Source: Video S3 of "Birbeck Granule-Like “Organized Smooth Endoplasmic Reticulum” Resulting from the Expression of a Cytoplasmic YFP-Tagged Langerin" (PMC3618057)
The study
Langerin is a transmembrane lectin needed to form Birbeck granules, the characteristic organelles of Langerhans cells. The authors express Langerin fused to YFP in the M10 human melanoma cell line and test how the position of the tag (cytosolic or luminal) and its ability to dimerize affect the protein's traffic and the membranes that contain it.

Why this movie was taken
It is one of a set of live recordings made during FRAP (fluorescence recovery after photobleaching) experiments on different fusions. Here the cells stably express YFP-Lang, with YFP on the N-terminal, cytosolic end. Single grayscale panel; white is YFP fluorescence, so it shows where the fusion protein is. Spinning disk microscope, 100x objective. According to the methods, images were taken about every 1.6 s, and a selected region was laser-bleached in about 75 ms after the first 5 to 12 images. No clock or scale bar is printed; it is unclear whether frames are single planes or projections.

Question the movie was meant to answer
How mobile are the YFP-Lang structures, and does fluorescence change in the bleached region over time?

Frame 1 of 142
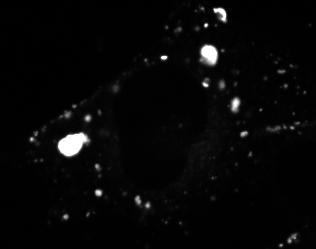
This melanoma cell sorts YFP-Langerin into two very unequal pools, a few large bodies that hold much of the signal and many small carriers. Langerin is a trimeric lectin that spans the membrane once; in other work it cycles between the plasma membrane and recycling endosomes, and its luminal lectin domains help zipper membranes into Birbeck granules. Here YFP sits on the cytosolic tail, so a weakly dimerizing tag could link neighbouring membranes from outside, probably clustering or stacking them.

The dark oval is the nucleus, which the membrane protein cannot enter. Around it lie one very large lobed body, a second rounded one, a crescent that may be the wall of a vacuole or a curved membrane stack, and scattered puncta, probably endosomes or transport vesicles. Puncta also line the cell margin and a thin row at the periphery, while a faint haze beside the nucleus may be endoplasmic reticulum. The largest bodies are saturated, so their internal structure is hidden.

No bleached region is evident, so this is presumably the starting state. Bleaching will ask whether Langerin diffuses within these bodies, is resupplied by vesicles, or stays locked in place; one frame cannot yet show mobility.

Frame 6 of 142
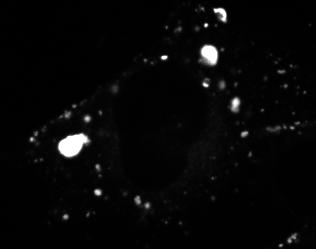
Over roughly 8 s the cell holds nearly all its YFP-Langerin compartments in place, and no structure has been bleached yet, so this is still the baseline. The two big bodies and the crescent keep their outlines, with no visible budding or fusion, although saturation could hide exchange of protein within them.

The smaller carriers mostly jiggle around fixed positions. One exception is a faint punctum above the nucleus: it starts close beside a neighbouring spot and creeps along the nuclear edge toward the brighter carrier there, covering only about a twentieth of the nucleus's width. In other cells, motors carry endosomes along microtubules at about a micrometre per second, which would take a carrier across a good part of the nucleus's width in this time. None of the bright puncta does that, so most are probably tethered, confined by the crowded cytoplasm or pausing between runs. The row at the periphery is equally steady, which suits membrane-associated or anchored carriers.

Stationary organelles say nothing yet about whether Langerin molecules move within their membranes.

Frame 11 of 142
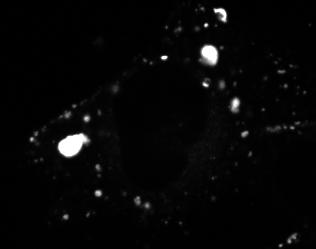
The cell still holds its YFP-Langerin compartments in place, and no organelle has suddenly lost its signal, so the bleach has not visibly happened after about 16 s of recording. The lobed body beside the nucleus keeps its outline and short side projection. That projection is therefore a stable part of the compartment, or a neighbour docked against it, rather than a carrier caught budding off.

Small carriers shift only slightly, without a sustained directed run, which strengthens the view that most are tethered or caged by the cytoskeleton. Several of the dimmer carriers and the perinuclear haze look slightly weaker, while the large bodies do not. Mild bleaching by the imaging light or a small focus change could explain this, and saturation would mask a similar loss in the large bodies, so it is not evidence that Langerin is moving between the pools.

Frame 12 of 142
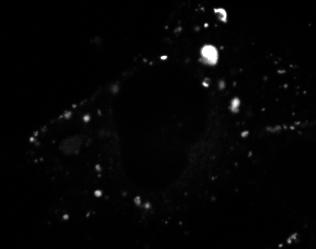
The laser has now destroyed most of the YFP in the largest Langerin body, so the recovery test begins here. The protein and its membranes should still be there, with only the fluorophore lost. In keeping with that, a faint, fairly even remnant keeps the body's place and approximate outline, so the compartment did not leave or burst. Because the body was saturated beforehand, the fraction bleached cannot be judged.

The side projection dimmed too, so it lay within the bleached area, which leaves open whether its membrane is continuous with the main body. Carriers just outside, including the bright one nearby, keep their signal and position, so the loss is local.

With almost the whole body dark, little bright Langerin remains inside to redistribute. Substantial recovery would probably need supply from outside, by vesicle fusion or through connected membranes. A small brighter spot at the remnant's edge could be surviving YFP or a carrier previously hidden by glare; one frame cannot show delivery.

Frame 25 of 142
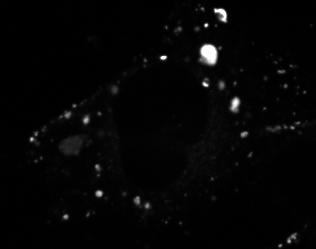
Over about 21 s the bleached Langerin body regains a little fluorescence, and most of that returns almost at once. The remnant brightens by about 60% within roughly 5 s of the bleach, then gains only slightly more. It stays far dimmer than before the bleach, and since it was saturated then, the true fraction regained is smaller than it looks. Unbleached carriers vary by only about a tenth meanwhile, so a focus or lamp change does not explain the rise.

The signal rises fairly evenly across the body, with no bright front entering from one side, and the small spot at its edge persists but stands out less. No visible carrier fuses with it: the bright one nearby only shifts and begins to elongate, and remains separate. A rise this fast and even is what YFP returning from a reversible dark state would give without any protein movement; such photoswitching is a known artefact in bleaching experiments with GFP-type proteins (PMC4169462). Rapid diffusion of unbleached Langerin from above or below the focal plane through connected membrane is an alternative, and vesicles too small to resolve could contribute. Mobility is therefore possible but not yet shown.

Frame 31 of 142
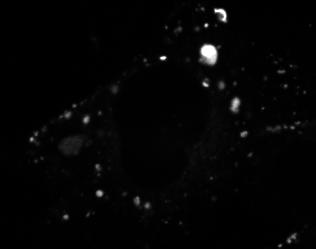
The bleached Langerin body stops gaining on its neighbours over these roughly 10 s. It remains a dim, fairly even patch that dims in step with the unbleached carriers, and no visible carrier fuses with it. A short rise followed by a stall fits a small exchangeable pool that is soon used up, or YFP returning from a dark state. It argues against rapid resupply of the whole body.

All the compartments weaken together, by about a sixth and mostly within the last 3 s or so. The perinuclear haze falls just as much and the spots stay as sharp, so a drop in illumination is likelier than Langerin leaving organelles, gradual bleaching or defocus. With less glare, the lower part of the rounded body drops below saturation and shows that the body is unevenly loaded, perhaps because its membranes are thicker or more densely packed on its brighter side. Nearby carriers still only jiggle, though a small one has closed in on the edge of the rounded body.

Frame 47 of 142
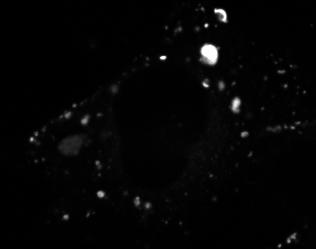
The bleached Langerin body remains dim and evenly lit over about 26 s, but it now gains a little. It brightens by about a fifth while unbleached carriers brighten by only about a twentieth, so the shared flicker does not account for all of it. The gain is spread over the whole patch with no visible entry point. It could be slow delivery by unresolved vesicles, inflow through connected membrane, slow return of YFP from a dark state, or more of the body moving into the focal plane.

Most of the large body's Langerin is still not being replaced on this timescale, as expected if its membranes are slow to exchange. The bright carrier next to the body draws out a dimmer tail but stays separate, so no visible fusion supplies it. The elongated carrier below the body resolves into a brighter and a dimmer spot above a third. A small carrier now touches the edge of the rounded body as a bump, docked or simply overlapping it.

Below the rounded body, a small compartment keeps a bright cap on one side of a faint ring. Langerin probably lies in its limiting membrane, with a persistent thicker or stacked patch that does not visibly spread around the rim.

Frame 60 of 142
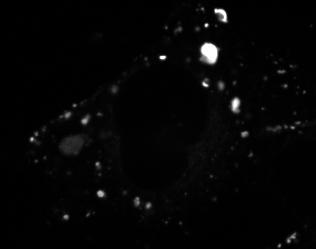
The bleached Langerin body gains nothing measurable on its neighbours over these 21 s, about 77 s after the bleach. It brightens slightly, but the unbleached carriers and the perinuclear haze brighten with it, so the change reflects the imaging rather than delivery. The patch keeps its place and outline. This strengthens the case that most of its Langerin exchanges slowly with the rest of the cell. It does not show that the molecules are immobile inside, because nearly the whole body was bleached and little bright protein was left to mix.

The small ringed compartment keeps its bright cap on the same side. In a fluid, uniform membrane, Langerin would probably spread around so small a rim within seconds, so the cap is probably a stacked or clustered domain, although molecules could still move within it. No visible carrier fuses with the bleached body.

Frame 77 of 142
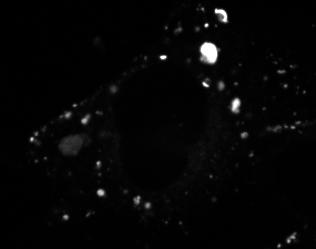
About 104 s after the bleach, the large body has still not been refilled with fluorescent Langerin. It remains a dim patch, gaining perhaps 5% on the unbleached carriers over these 27 s, only just more than the flicker they share. Its fainter side extension remains visible toward the nucleus, and no carrier visibly fuses with either part. So small a gain argues against rapid vesicle supply, though very slow exchange remains possible.

The unbleached compartments also keep their internal differences. The rounded body retains a dim shoulder with a small spot in it beside its saturated part, so either the shoulder is a separate, docked compartment or Langerin does not mix freely across that boundary. The bright cap on the small ringed compartment looks narrower and straighter but does not spread around the rim. Slight rotation of the organelle or a small focus change could explain that, and a persistent cap still fits a stacked or clustered membrane domain, perhaps favoured by cytosolic YFP pairing.

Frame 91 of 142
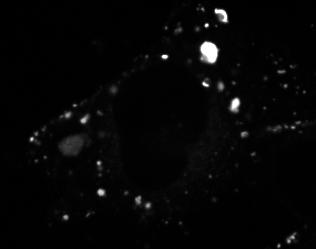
The bleached Langerin body stays dim about 126 s after the bleach but keeps creeping upward. It gains roughly 8% on the unbleached carriers over these 22 s, evenly across the patch and with no visible carrier fusing with it. The rise is therefore slow rather than absent, though delivery, membrane inflow and slow recovery of YFP itself would look alike here.

The cell does keep rearranging its organelles slightly. The elongated body beside the nucleus tilts gradually, and its saturated part broadens while a dimmer lower lobe persists. Rotation of an unevenly loaded compartment, or two docked ones shifting against each other, would explain this without new Langerin arriving; the whole field is also a little brighter. Below the bleached body, the elongated carrier again resolves into a brighter and a dimmer spot, as it did about 70 s earlier before closing up, so neighbours shifting against each other are likelier than the start of a division. Cytoskeletal tugging or crowding probably drives these small movements.

The bright cap on the ringed compartment still does not spread, so its membrane domain outlasts the organelle's jiggling.

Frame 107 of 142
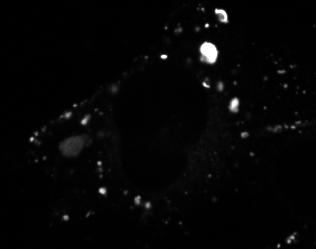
The cell still does not visibly refill the large body with fluorescent Langerin, about 152 s after the bleach. The body stays a dim, even patch and makes no net gain on the unbleached carriers over these 26 s, so the slow creep upward has paused. Its side extension stays attached or docked and gains no brighter signal, and no carrier visibly fuses with either part.

On the nuclear side of the elongated bright carrier, a small dim carrier that had already stretched out now separates into two puncta. Their combined signal stays about the same, so no Langerin is gained or lost. That fits a division, but two neighbours moving apart would look the same.

The spots below the bleached body remain a short, jiggling column without separating much further, so they are more likely neighbouring carriers, perhaps held along a shared track, than one carrier dividing. The ringed compartment's cap now looks more curved but still covers only part of the rim, probably because the organelle has turned slightly. The rounded body also keeps its dim shoulder. These lasting differences fit clustered or stacked membranes, but only bleaching part of such a domain would test whether Langerin moves within it.

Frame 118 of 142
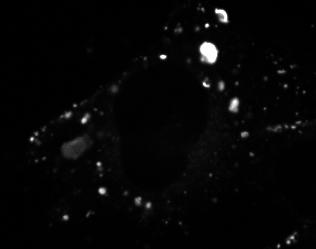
The bleached Langerin body changes shape without being refilled. About 170 s after the bleach, it has drifted a little toward the nucleus and drawn out into a more angular oval. As its margin-facing edge flattens, a brighter band builds along that edge over about 10 s, reaching some 40% above the patch's middle. The body's total signal does not rise, so this is probably bleached membrane folding or tilting edge-on there, rather than bright Langerin arriving. The reshaping is gradual over these 18 s, so the compartment's boundary is deformable, probably pushed or pulled by the cytoskeleton and crowded neighbours. A deformable organelle can still hold Langerin in slowly exchanging membranes, so the two observations do not conflict.

The side extension now lines up with the main body and the boundary between them is less distinct. That could mean continuous membrane or simple overlap, and with both bleached, Langerin passing between them would be hard to see.

The elongated carrier next to the body briefly resolves into a bright and a dimmer part, then closes up again. Two docked carriers, or one unevenly loaded carrier, fit better than a completed division, and neither part fuses with the body.

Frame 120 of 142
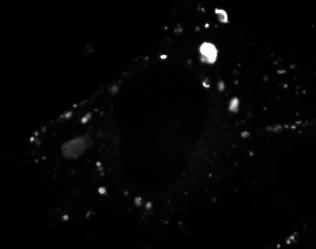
The cell barely changes its Langerin distribution over these roughly 3 s, about 173 s after the bleach. The bleached body stays dim and no carrier fuses with it. The bright band along its flattened edge is still there but already weakening, which suits a passing fold or tilt of its membranes rather than a deposit of new Langerin. Its side extension looks fainter and more distinct from the main body, so their closer alignment in the last note was probably a small shift or focus effect, not a merging of membranes.

The elongated carrier next to the body again shows a bright and a dimmer part. This repeated opening and closing favours two docked carriers, or one unevenly loaded carrier that flexes, over a division in progress.

The unbleached rounded body keeps its dim shoulder and the small ringed compartment its one-sided cap. Both are expected over so short a time if Langerin sits in stable clustered or stacked membrane, but they do not show whether its molecules move within those domains.

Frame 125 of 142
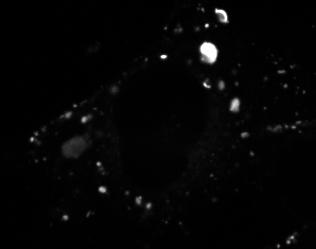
The cell still does not visibly refill the bleached body with Langerin, about 181 s after the bleach. Over these 8 s the patch stays dim, the band along its edge fades so that it is even again, and no carrier fuses with it. The elongated carrier beside it swings its dimmer part round while the bright part stays nearly in place. The two parts remain joined or docked, so it pivots rather than divides.

The elongated body beside the nucleus weakens, most visibly in its bright upper part, while its outline holds. Carriers across the cell and the perinuclear haze dim with it, by about a tenth and mostly in one step, and the spots stay sharp. A drop in illumination is therefore likelier than Langerin spreading through that body's membrane or leaving it. The cap on the small ringed compartment also thins without the rest of its rim brightening. The small spot within the rounded body's dim shoulder is still there after more than a minute, which slightly favours a separate docked compartment over a dim domain of the same membrane.

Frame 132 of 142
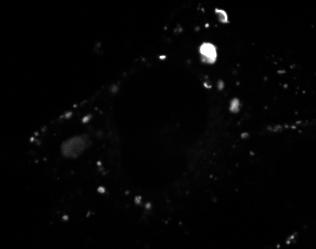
The cell leaves the bleached body essentially unfilled about 192 s after the bleach, and no carrier visibly fuses with it over these 11 s. It remains a dim, even patch that eases slightly back away from the nucleus.

The elongated carrier next to it draws its dimmer part back in and becomes a compact oval again. This further supports a flexing carrier, or two docked ones, over a division in progress.

The elongated body beside the nucleus weakens a little more without its dimmer parts brightening, and so do carriers throughout the cell and the perinuclear haze, by about a tenth. Langerin spreading within one membrane would not explain so general a loss, and the spots stay sharp, so dimmer illumination is the likeliest cause.

The ringed compartment's cap now lies along its lower side, and a faint separate spot appears above it. The organelle has probably turned, with a neighbour shifting into view, while the cap itself stays confined as a clustered or stacked domain would.

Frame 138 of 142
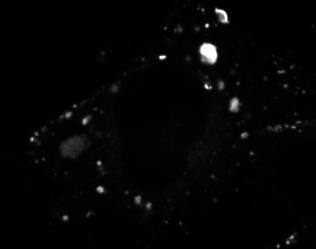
The cell ends this stretch with its bleached Langerin body still largely unfilled, about 202 s after the bleach. Over roughly 10 s the body stays dim and even, its edge shifting slightly away from the nucleus, and no visible carrier fuses with it. It brightens a little, but only in step with the rest of the cell. Apart from the fast early rise, which may be YFP returning from a dark state, and the slow creep that followed, most of its Langerin has not been replaced in over three minutes. Slow exchange through isolated, clustered or stacked membranes fits best. Because nearly the whole body was bleached, movement of Langerin within it remains untested.

The elongated carrier beside the body again extends its dimmer part while its bright part stays close by, so it keeps flexing rather than dividing.

The ringed compartment's cap gathers into a brighter spot with a short arm, yet still leaves most of the rim dim. The organelle has probably turned a little more, keeping its Langerin-rich domain confined. The elongated body beside the nucleus brightens again together with carriers across the cell, in one step, which suits a change in illumination better than any movement of Langerin.

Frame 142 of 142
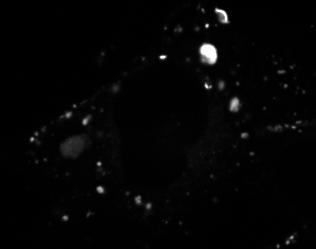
The cell shows no visible change in its Langerin distribution over these last 6 s or so, and the recording ends about 208 s after the bleach with the large body still dim and even. Measured against unbleached carriers, the body is now about 1.6 times as bright as it was 5 s after the bleach, yet all the signal regained is at most about a tenth of what the laser removed. Its outline holds, no visible carrier fuses with it, and the elongated carrier beside it stays extended without dividing. The rounded body keeps its dim shoulder and the ringed compartment its one-sided cap, so unbleached Langerin also remains unevenly spread.

Slow exchange through isolated, clustered or stacked membranes is still the likeliest reading, and cytosolic YFP pairing could contribute, but this movie has no comparison with a non-dimerizing tag. One limit is that this body held a large share of the cell's Langerin, so bleaching it depleted the bright supply, and small carriers could replace only part of it even if they exchanged freely. Mobility within the body remains untested.

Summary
These melanoma cells concentrate membrane-bound YFP-Langerin in a few large bodies and many small carriers, probably endosomal. In the first 16 s nearly all of them held their places and only jiggled. By about 18 s (frame 12) the laser had bleached the largest body, which kept its position and approximate outline as a dim remnant. The body regained a little even signal within about 5 s (frames 12 to 15), then crept up slowly for about two and a half minutes (to about frame 103) before levelling off, still dim at the end, about 208 s after the bleach. It shifted and reshaped meanwhile, with a bright band along one edge for some 15 s (around frames 111 to 120) that added no total signal, so it was probably a fold. No visible carrier fused with it. The rest of the cell dimmed and brightened together by up to about a quarter, haze included and with spots still sharp, which suggests changing illumination rather than moving Langerin. An elongated carrier next to the bleached body repeatedly flexed, and a small ringed compartment kept Langerin on one side. The likeliest reading is slow exchange of Langerin between large, long-lived membrane compartments and the rest of the cell. What the large bodies are is not shown. Besides clustered endosomes, they could be stacked endoplasmic reticulum: in other cells, some membrane proteins with a fluorescent tag make such stacks, and for some of them non-oligomerizing tags abolish it, although for calnexin tag pairing is not needed (PMC2737311).

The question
The movie answers this partly. Fluorescence in the bleached body does change, but little. Corrected with unbleached carriers, it rises by about half in the first 5 s and by a further 60% or so by frame 103, then stays level to frame 142. Because the body was saturated before bleaching, only an upper limit can be given: at most about a tenth of the lost signal returns in three and a half minutes, assuming a linear display. The fast part may be YFP recovering from a dark state (photoswitching is a known artefact, PMC4169462). The slow part could be delivery, inflow from membrane outside the focal plane, or slow recovery of YFP itself. As organelles, most structures move little, jiggling or flexing without sustained runs; the one faint object that drifts further lies beyond the visible cell margin and may not belong to this cell. In the companion recordings of Lang-YFP and of mYFP-Langerin, which carries the A206K mutation, puncta rearrange far faster. Signal in the bleached region also returns to roughly 90% or more of its starting level relative to the rest of the cell, although those regions held many small mobile vesicles rather than one large body. That contrast supports a role for tag position and dimerization. Movement of Langerin within the large body remains untested, because nearly all of it was bleached and the bright supply was depleted.

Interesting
1. The small ringed compartment keeps a bright cap covering part of its rim for the whole movie, though the cap changes shape and orientation (frames 1, 77, 142). Langerin may be held in a clustered or stacked domain. Confidence is moderate, since a docked neighbour could look similar. Correlative electron microscopy, or a non-dimerizing YFP, would test this.

2. A small dim carrier near the bleached body stretches out and separates into two puncta that stay apart (frames 77, 91, 107, 142), with their combined signal unchanged as they part. Small carriers may still divide while the large bodies barely exchange. Confidence is high for the separation, low for a division, since two overlapping neighbours could do the same; faster imaging with a second membrane marker would help.

3. The peripheral row of carriers stays in place for nearly four minutes, apart from small shifts. It may be anchored to the cytoskeleton or to the plasma membrane. Confidence is high for the lack of movement, low for the cause. Labelling microtubules and actin, depolymerizing each, and imaging by TIRF would separate these.

